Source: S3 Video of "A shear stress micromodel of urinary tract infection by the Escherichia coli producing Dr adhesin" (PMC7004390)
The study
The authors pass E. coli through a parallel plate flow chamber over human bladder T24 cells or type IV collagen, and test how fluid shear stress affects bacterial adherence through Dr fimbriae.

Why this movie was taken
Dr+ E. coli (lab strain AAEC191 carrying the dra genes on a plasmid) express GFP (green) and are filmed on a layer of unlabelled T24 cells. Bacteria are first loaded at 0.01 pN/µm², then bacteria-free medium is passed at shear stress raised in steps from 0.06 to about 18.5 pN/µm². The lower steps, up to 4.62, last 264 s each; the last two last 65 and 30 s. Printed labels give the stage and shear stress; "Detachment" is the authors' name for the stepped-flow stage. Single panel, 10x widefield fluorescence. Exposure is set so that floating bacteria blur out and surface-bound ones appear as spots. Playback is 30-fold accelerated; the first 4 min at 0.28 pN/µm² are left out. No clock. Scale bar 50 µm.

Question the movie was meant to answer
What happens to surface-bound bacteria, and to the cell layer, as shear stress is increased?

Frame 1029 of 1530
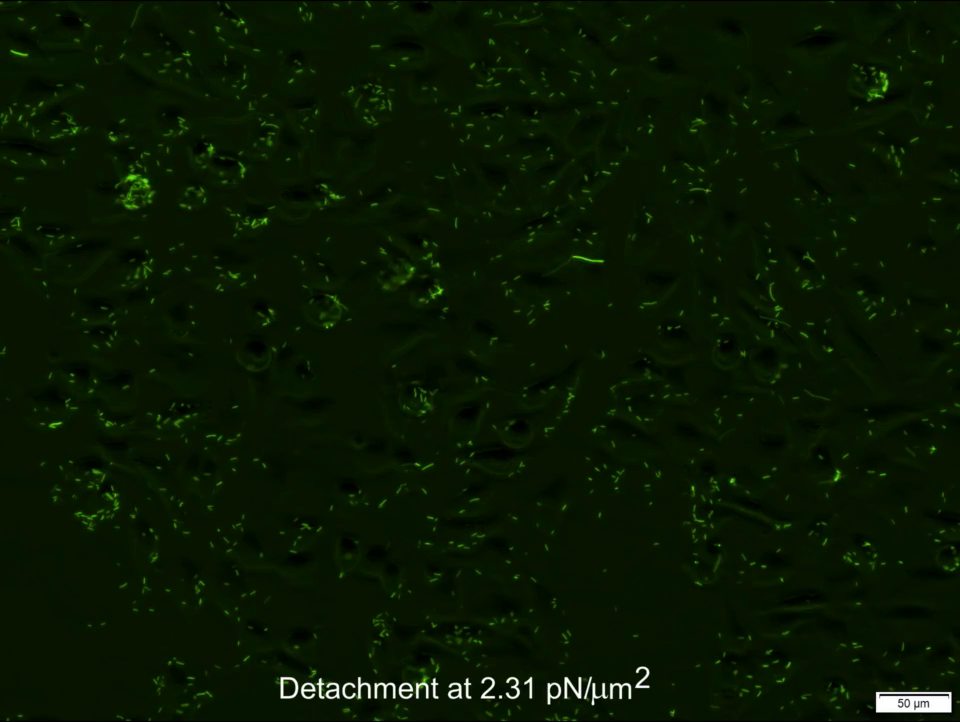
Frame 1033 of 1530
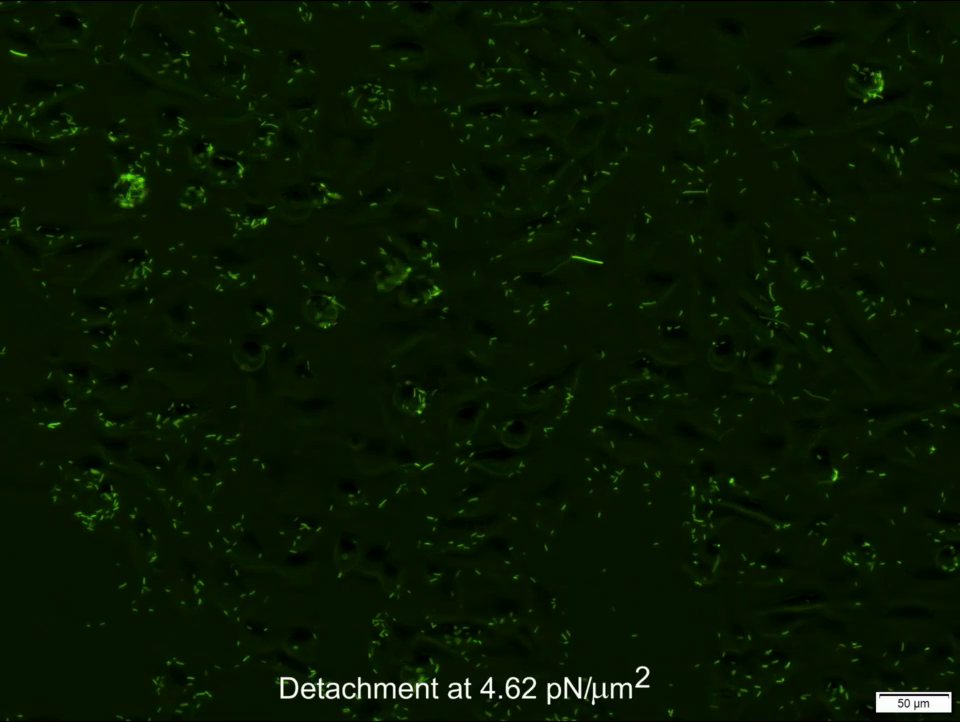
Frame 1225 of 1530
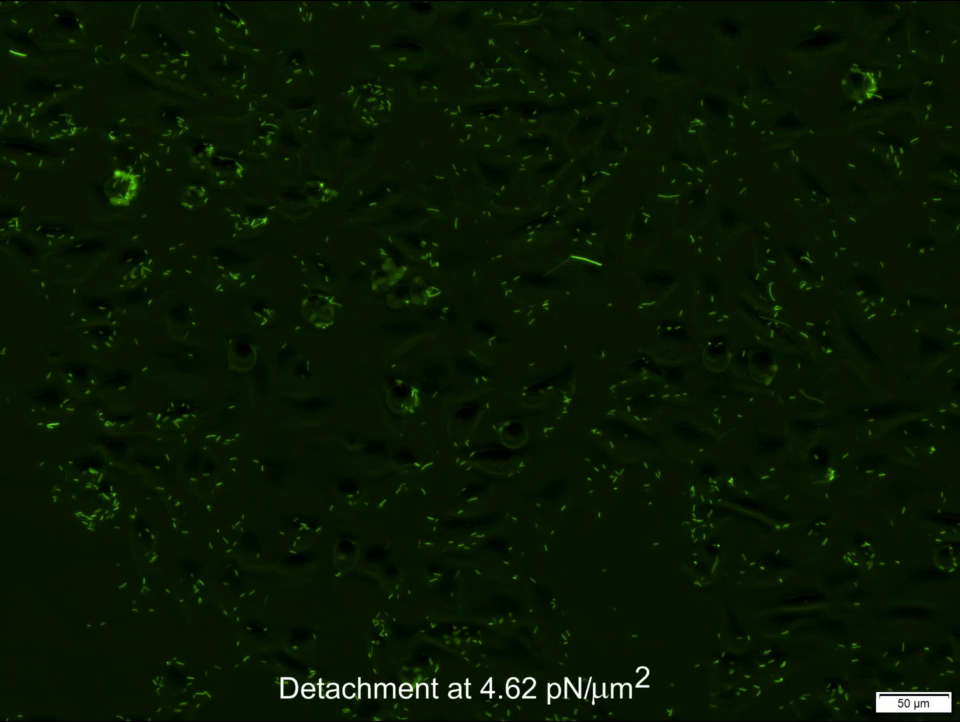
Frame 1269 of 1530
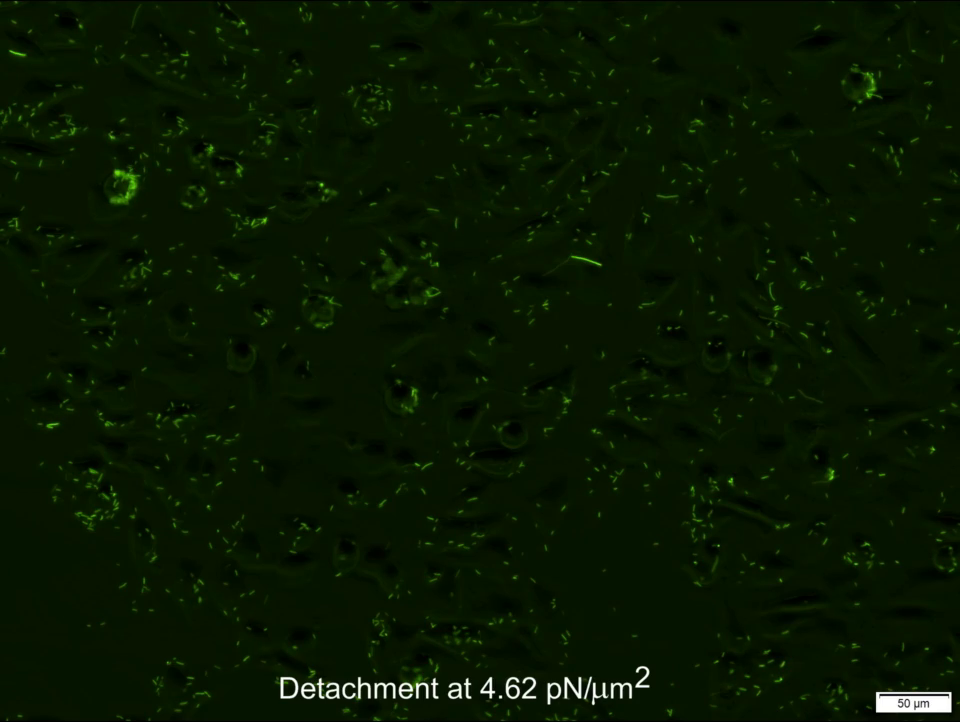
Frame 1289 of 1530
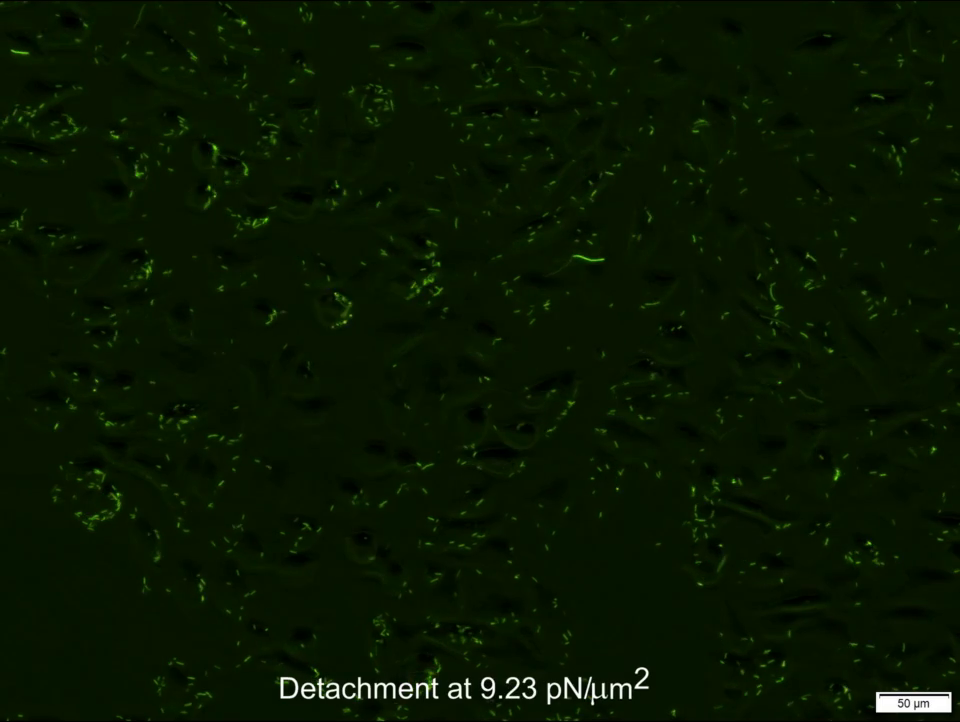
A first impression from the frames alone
A filament slides about 36 µm past fixed rods, returns about 19 µm, then is lost. Seen (tracked in the notes): it moves downstream at 2.31, mostly late in the step, with little rotation. It moves back with slowing speed during the 4.62-labelled step and disappears at the onset of 9.23. Inference: return without a push suggests an elastic tether. Tens of micrometres is long for a fimbrial shaft, so a drawn-out host membrane tube pulled through GPI-anchored CD55 is plausible. Serial rebinding explains sliding but not a smooth return.

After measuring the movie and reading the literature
Dragged bacterium springs back when flow drops
One long bacterium dragged about 37 µm over bladder cells slid smoothly back about 24 µm, starting when 111 of 118 patches of the image also moved back, which suggests that the flow had fallen although the label says it doubled, and that this bacterium was held by a stretchy link of unknown material.

What could not be tested comes first. There is no flow trace and no host-membrane or CD55 label, and no filament on collagen went through a slide and an unloading. The case rests on one filament in one movie.

That filament, about 17 µm long, lies still on the T24 layer for some 840 frames. In the 2.31 pN/µm² step it creeps, then runs downstream, 52 px (about 37 µm) in all. Between frames 1030 and 1033 it reverses and slides back 34 px (about 24 µm) over 250 frames, slowing steadily, with no downstream step above 0.2 px. It is gone at 1288. Fixed rods on the cell below shift by 2 px or less. The observation is real.

The first reader missed that nearly everything reverses with it. I divided the image into patches without selecting cells. At the label change from 2.31 to 4.62, 111 of 118 moved upstream, and 108 of 117 were still upstream at the end of the step. At S4's step to 4.62, none of 133 were upstream and 127 were downstream after 60 frames. Part of S3 labelled 18.45 is also plainly unloaded, 98 of 98 patches. I infer that shear fell and stayed low in the step labelled 4.62. How low is unknown: the layer drop of 0.60 px is smaller than a passing dip of 0.80 px before the 2.31 step.

So the filament probably did not return against doubled flow. It was released and pulled back, which needs a stretchable link; rebinding alone does not give a smooth return. The link is not seen. Type 1 pili give the same behaviour over 4-4.5 µm; membrane tethers from neutrophils reach about 20 µm. A host-derived link is the better guess, but a pre-existing host fibre or a bacterial appendage remains open. The match to host-patch kinetics is loose: the filament's half-time is 33 frames, against 3-15 in seven of eight chosen patches.

Against a general phenomenon: seven other long objects in S3 did not slide more than 2 px, and one of them moved about 10 px upstream with no prior slide. In S4 two filaments slid and were lost, and one stayed. In S7 one stayed put.

The paper plots forward sliding (Fig 5), not return. Its Fig 2D curve flattens in the 4.62 segment while the three Cm curves keep falling there. That would fit a lost flow step, but S3 counts do not reproduce the plateau exactly, and S3 is not proven to be that replicate.

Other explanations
1. Whole host cell moving beneath: <3%. Rods beneath moved <=2 px against 34; aligned average shows no co-moving body, though a very faint one could escape.
2. Filament stuck to an unlabelled thin host process, retraction fibre or debris strand, not drawn by the bacterium: about 25%. For: two rod groups near its start crept upstream 4-7 px, partly before unloading; one spot went about 4 px out and 8 px back; a rod on a cell edge recoiled in the pause. Against: these motions are far smaller.
3. Stretchable bacterial appendage: about 20%. For: type 1 pili extend and contract under flow. Against: 4-4.5 µm there, 24 µm here; Dr fimbriae are described as thin flexible or curled fibres.
4. Serial rebinding: explains outward creep and plateaus; <5% for the smooth return.
5. Backflow pushing it upstream: about 8%; could give the first snap, hardly 250 frames of slowing return past fixed rods.
6. Swimming or gliding: about 3%.
7. Drift, focus, tracking: excluded at this size; layer shift about 1 px.

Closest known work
Nearest: PMC3683016 (opened, keyword passages): E. coli on type 1 pili in a parallel plate chamber move with the flow when shear rises and upstream when it falls, fast then slow. Left as new: one filament with Dr fimbriae on host cells, 24 µm instead of 4-4.5 µm, material unknown.
PMC8230032 (opened, keyword passages): neutrophil membrane tethers up to about 20 µm, extraction threshold about 35-45 pN, can retract; same scale, no bacterium.
PMC6274349 (opened, keyword passages): filamentous E. coli aligned and retained in flow; no recoil in passages read.
PMC13608002 (opened, keyword passages): Dr envelope, stepped shear on glass and polystyrene; no recoil in passages read.
PMC4256016 (abstract opening only): yielding elastic tethers of E. coli.
PMC7004390 (source, opened): forward sliding only.
Ten title/abstract searches found no bacterium drawing a host membrane tube under flow; that is limited coverage.

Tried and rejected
Global drift and a co-moving host body. Further sliders among rods: 878 of 1057 spots linked; 76 moved >2 px out, 46 of them came back >=2 px and 22 less than 1 px; 7 moved >6 px, of which 3 returned by at least half and 3 by <1 px. Most of this is near layer or bud motion, and none matches the filament. Linking loses fast objects: the target filament itself was lost by the a check linker, so this search can miss other sliders. In the earlier hand-picked tracks not all recoiled: 'bud D' and the long filament near x=600 were essentially unchanged from 1027 to 1279; that is why the unselected grid was run. Transient streaks as a flow gauge: uninformative. The claim that the 0.60 px drop proves near-zero flow was withdrawn. Scale-bar line detection failed. No force estimate is relied on.

